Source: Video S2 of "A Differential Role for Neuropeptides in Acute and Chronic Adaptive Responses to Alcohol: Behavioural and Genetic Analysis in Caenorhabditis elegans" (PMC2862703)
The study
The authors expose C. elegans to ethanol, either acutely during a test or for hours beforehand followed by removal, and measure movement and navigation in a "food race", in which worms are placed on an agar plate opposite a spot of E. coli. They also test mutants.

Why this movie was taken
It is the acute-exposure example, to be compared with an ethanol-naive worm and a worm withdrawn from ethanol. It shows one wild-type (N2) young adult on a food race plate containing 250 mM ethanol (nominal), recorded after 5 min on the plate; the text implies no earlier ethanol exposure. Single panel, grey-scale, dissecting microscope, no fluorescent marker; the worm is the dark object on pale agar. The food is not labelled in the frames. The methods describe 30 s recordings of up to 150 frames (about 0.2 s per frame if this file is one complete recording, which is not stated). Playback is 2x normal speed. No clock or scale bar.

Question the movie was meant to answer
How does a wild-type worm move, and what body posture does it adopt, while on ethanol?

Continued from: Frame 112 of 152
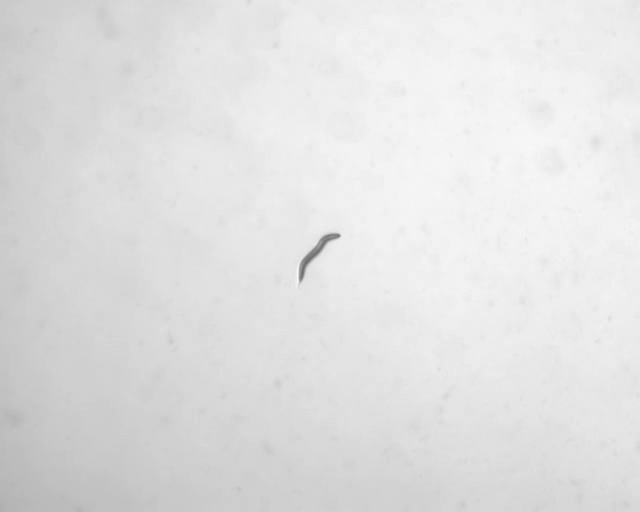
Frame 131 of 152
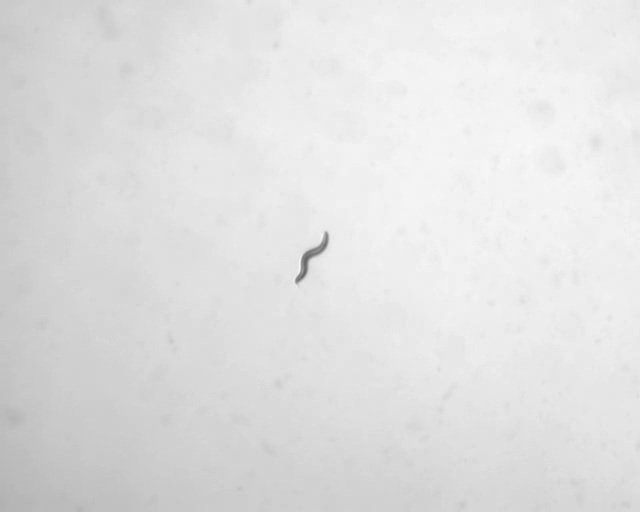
The worm switches from forward to backward crawling here. At first the neck bend travels back to mid-body and the rear bend reaches the last tenth of the body, but it lingers there instead of running off, and the head stays nearly straight. From about frame 122 the bends move headward: the curve near the tail tightens and shifts to mid-body by about frame 130, the opposite curve ahead of it reaches the neck, and the old mid-body bend leaves through the head. In other work, AVA command interneurons and A-type motor neurons drive such tail-to-head waves, so that circuit probably remains usable under ethanol. This is a stronger version of the short headward shift seen before frame 32.

The head draws back and sideways by about a quarter of a body length, partly by folding into a deeper S, while the body's centre retreats by about a tenth and the tail by roughly half that. The worm moves over the agar by only about a fifth of the distance its wave travels, so it slips in reverse as it does going forward. This deeper posture supports the frame 62 view that body muscle isn't capped at shallow bends. The switch may be spontaneous or steering-related; nothing ties it specifically to ethanol. The interrupted forward cycle can't test the progressive slowing suggested in the last note.

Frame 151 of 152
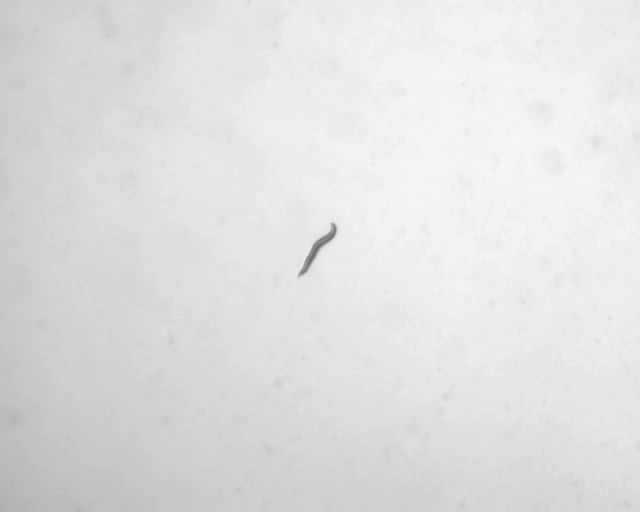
The worm returns to forward crawling, so the reversal was brief and the switch back to forward drive, probably from AVA/A-type to AVB/B-type neurons, still works on ethanol. The bends hold still for about five frames, then run tailward again. The head flexes outward and hooks back by about frame 137, and that hook passes through mid-body into the rear by frame 148. The same-side hook returns at about frame 151, roughly 3 s later at 0.2 s per frame, and the wave runs along the body about as fast as at the start of the recording. The progressive slowing suggested at frame 112 is therefore not supported.

Travel remains poor: the tail gains about a tenth of a body length, while the bend slides tailward over the agar by nearly half. While the S is fairly deep, up to about frame 145, the worm gains about a third of the distance its wave travels, much as in the deep S before frame 62; as the body flattens, that gain falls by about half. This supports the link between shallow bending and slip, although even the deeper S slips a good deal, so grip may matter too. The rear half ends nearly straight. Overall, this worm keeps rhythm and relay but converts them weakly into thrust, consistent with ethanol-reduced muscle drive.

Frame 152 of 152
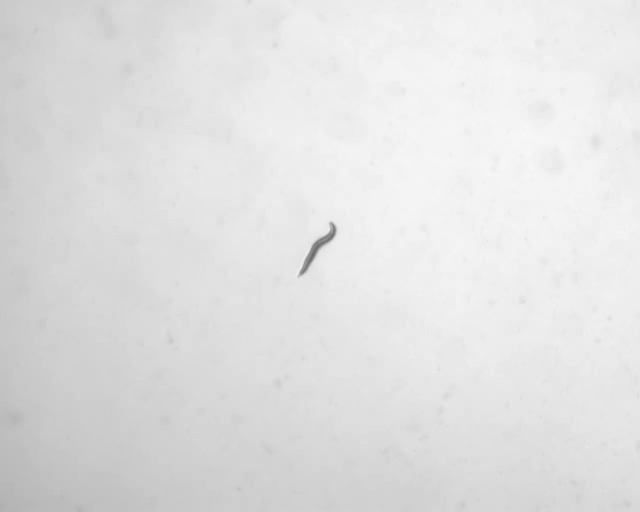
The worm deepens the head hook it was already making, so head muscle on that side is still contracting as the movie ends. The tip curls slightly further inward and the curve behind it becomes fuller, while the mid-body bend holds its place. The rear half stays nearly straight, and the tail tip doesn't measurably advance. Head drive therefore leads again, before the body has taken up the new bend. With so little curvature behind mid-body, the worm probably has little to push with at this moment. The step is small, and uneven frame timing makes its speed unreliable.

It adds no new evidence about ethanol, but it fits the pattern across the recording: strong though uneven head swings, working relay in both directions, and poor travel. Reduced recruitment of body muscle, perhaps through SLO-1, remains a plausible cause. Poor grip could also contribute, and separating the two needs the naive worm on comparable agar.

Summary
This young adult crawls by relaying head swings backward as alternating dorsoventral bends. In other work, head motor neurons start each bend, B-type neurons relay it during forward crawling, and body-wall muscle pushes against the agar. Times assume 0.2 s per frame, which is unconfirmed. From 0 to 10 s (frames 1-48) the worm repeats head swings, usually every 2-3 s, while bends slip tailward over the agar. A weak backward wave interrupts this at about 4.5-6 s (frames 23-32) and shifts the body back by about 4% of its length. Its clearest travel comes at about 10-12 s (frames 48-62), when one hook grows into a deep S. Shallow, slipping waves follow, with one hesitant cycle of about 3.6 s (frames 91-112). At about 24-26 s (frames 122-130) the wave clearly runs tail-to-head, and forward crawling resumes at about 27 s. Net travel is about 0.8 body length in the whole recording. Rhythm and relay therefore persist while thrust is poor.

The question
On 250 mM ethanol this worm crawls slowly, mostly forward, with two brief reversals, the first very small. It is neither paralysed nor limp. Its usual posture is a shallow, sometimes nearly straight body (frames 1, 62, 91), led by a head that swings intermittently to 60-90° from the neck. Deeper S shapes appear only at times (between 48 and 62, and around 125-145). Bends travel from head to tail but slide over the agar.

The study's unexposed worm (Video S1) gives a comparison. Its overall body curvature is about one and a half times as great, it gains nearly three quarters of the distance its wave travels, where this worm usually gains 10-35%, and its reversal is long and ends in an omega turn. Wavelength is similar (about half a body length in both). If both recordings last about 30 s, the unexposed worm travels about four times as far, with a similar cycle of about 2 s in its steady forward run, against 2-3 s or more here. This is one animal per condition on separate plates, so it fits an ethanol effect on bend depth and thrust but cannot prove one. Internal dose is unknown, agar grip may differ, and reduced transmitter release through SLO-1 is a hypothesis this movie cannot test.

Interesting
1. The flattening is not uniform. From head to mid-body, curvature is about 40% below the unexposed worm's, but near the tail it is about the same. Bends fade from head to mid-body in both worms by a similar proportion, so that fading is not by itself a sign that ethanol spares the head. Mid-body muscle may lose more drive, or the thin tail may bend easily. The pattern is fairly certain for these two animals, its cause is not. Curvature maps from many naive, exposed and *slo-1* worms, with calcium imaging of body muscle, would test this.

2. Bend depth largely predicts travel within this recording: shallow waves gain about 10-20% of the distance they travel and the deepest S shapes about 30-37%. Depth is probably not the whole story. The unexposed worm leaves a visible groove and this worm leaves none, and a withdrawn worm (Video S3) bends more deeply than the unexposed one yet gains only about 55%, also without a clear groove. Plates may therefore differ in grip. Confidence is moderate. Measuring slip against bend depth on agar of different stiffness and wetness, with and without ethanol, would separate these.

3. The worm reverses at frames 122-130 and recovers forward drive within about 2 s, so command-level switching may tolerate this dose better than thrust does. The reversal itself is clear, and a smaller one at frames 23-32 is likely, but what triggers them is unknown. Neither leads to an omega turn, unlike the unexposed worm's longer reversal. Reversal and turn rates in many worms, plus AVA and AVB calcium imaging at evenly timed frames, would test it.

